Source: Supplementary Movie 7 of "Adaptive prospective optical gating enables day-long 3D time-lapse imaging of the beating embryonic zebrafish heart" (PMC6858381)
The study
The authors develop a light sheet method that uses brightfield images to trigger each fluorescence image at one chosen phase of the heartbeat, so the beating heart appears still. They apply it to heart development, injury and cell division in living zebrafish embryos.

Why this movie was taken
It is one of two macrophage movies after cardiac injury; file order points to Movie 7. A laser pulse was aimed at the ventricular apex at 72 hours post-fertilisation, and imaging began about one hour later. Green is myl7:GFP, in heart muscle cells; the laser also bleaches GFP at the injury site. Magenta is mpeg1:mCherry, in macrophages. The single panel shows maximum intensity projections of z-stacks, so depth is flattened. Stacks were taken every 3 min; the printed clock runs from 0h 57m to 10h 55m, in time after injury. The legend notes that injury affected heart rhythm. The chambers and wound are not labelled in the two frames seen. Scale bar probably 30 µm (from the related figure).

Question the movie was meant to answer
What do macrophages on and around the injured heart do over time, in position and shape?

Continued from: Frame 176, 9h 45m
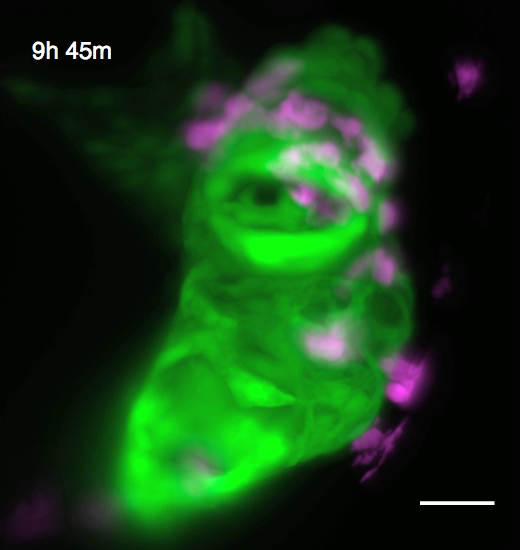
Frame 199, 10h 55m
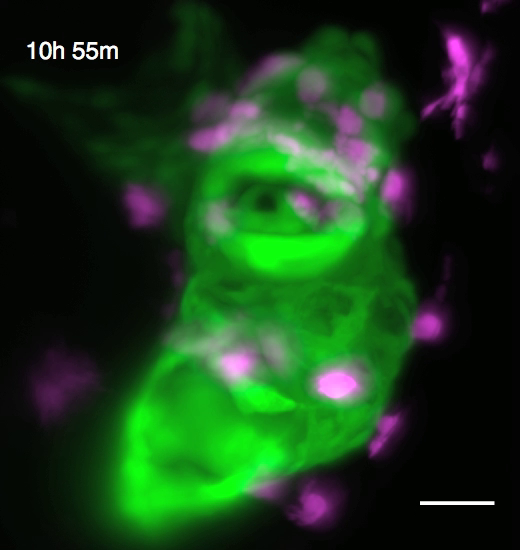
The lower lobe regains macrophages at the close, mainly in its junction-side half. The bright mid-lobe cell probably drifts toward the slit and spreads beneath its muscle band by 10h 19m. A very bright one appears by 10h 28m and moves about 20 µm tipward from 10h 31m, slowing and rounding by 10h 55m, as expected when a crawling cell withdraws its protrusions. A second bright cell shows at 10h 40m–10h 43m, dims for 9 min and is bright again at the same place at 10h 55m, so it or a successor moves through depth. Pale cells reach the tip, most extensively near 10h 43m, but little remains there by the end.

A ragged macrophage probably crawls tipward from the junction flank, about 45 µm in 21 min. The outer one stretches to roughly 50 µm, then shortens, while its bright neighbour disappears, so that contact was temporary.

Several macrophages, pale rounded bodies among them, line the slit's enlarged opening, while upper-lobe cells spread apart, some rounded. The brief double muscle contour at 10h 19m is probably a mistimed beat, not tearing. Ten hours of crowding at the upper lobe and slit fits recruitment to a wound there, with patrol elsewhere, though without an uninjured heart beside it this remains an inference.

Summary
The larval heart is a thin-walled muscular pump. Macrophages survey it by crawling and extending protrusions, and they may clear debris after injury. At 0h 57m a GFP-poor patch in the upper lobe, about 30 by 20 µm, is the likeliest laser wound. Macrophages crowd that lobe: they cover about a quarter of it at first, half by 3h 27m and 60% near 4h 51m, then about two-fifths from 8h 30m. Lower-lobe visits are more variable. Cells gather by 1h 18m–1h 39m, thin out by 2h 54m, then return repeatedly. Its tip half holds a changing set from about 4h 51m to 7h 0m, the longest stay there, with a sparser return around 7h 54m–8h 36m. Cells shift between round, stretched and branched shapes within minutes, often moving 20–50 µm and reversing. The slit's corner and outer flank serve as two-way routes. One slit cell stays from 5h 24m and becomes ring-like by about 7h 15m, and more macrophages line the slit from 8h 9m as a GFP-poor opening appears in it. The upper lobe sometimes jumps 4–7 µm and returns within minutes, probably from beat-phase differences.

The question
The movie answers this in part. Macrophages accumulate and persist over the upper lobe and slit, remain mobile for ten hours and change shape as they move. If the GFP-poor patch is the wound, this is recruitment to it. Other work on this injury supports that reading: the lesion is marked by lost myl7:GFP, macrophages aggregate there from 2 h, and at 48 h injured ventricles carried about five macrophages against about two in uninjured larvae (PMC7604347). The movie does not establish debris uptake or contact with muscle, because depth is flattened, the chambers are unlabelled and no uninjured control is shown. Identities across crowded or 3-min gaps are uncertain.

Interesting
First, the upper lobe keeps a crowd for ten hours, while lower-lobe groups come and go. A wound there is the simplest cause, but tissue environment could also hold cells. I am confident of the pattern and fairly confident of the wound's place. Chamber and wound markers, sham-injured controls and photoconversion of macrophages could test it.

Second, some structures stay fixed amid the traffic. A 4 µm mCherry body sits near the slit's corner from 4h 12m to about 9h 6m, and a ring-shaped cell that fades by 5h 57m leaves a faint remnant until about 8h. They could be fragments or dying macrophages; in other injured hearts macrophages left by reverse migration and death was not seen (PMC7604347). My confidence is low. Death and lysosome markers would help.

Third, mCherry-poor compartments last over half an hour in the group below the corner, while similar gaps in a second cell open from 6h 27m and close by 6h 54m as it branches. The first could be phagosomes or vacuoles; the second are more likely gaps between processes. In related movies, macrophages internalised GFP-positive muscle debris (PMC9616726). Membrane markers and unprojected stacks would separate these.

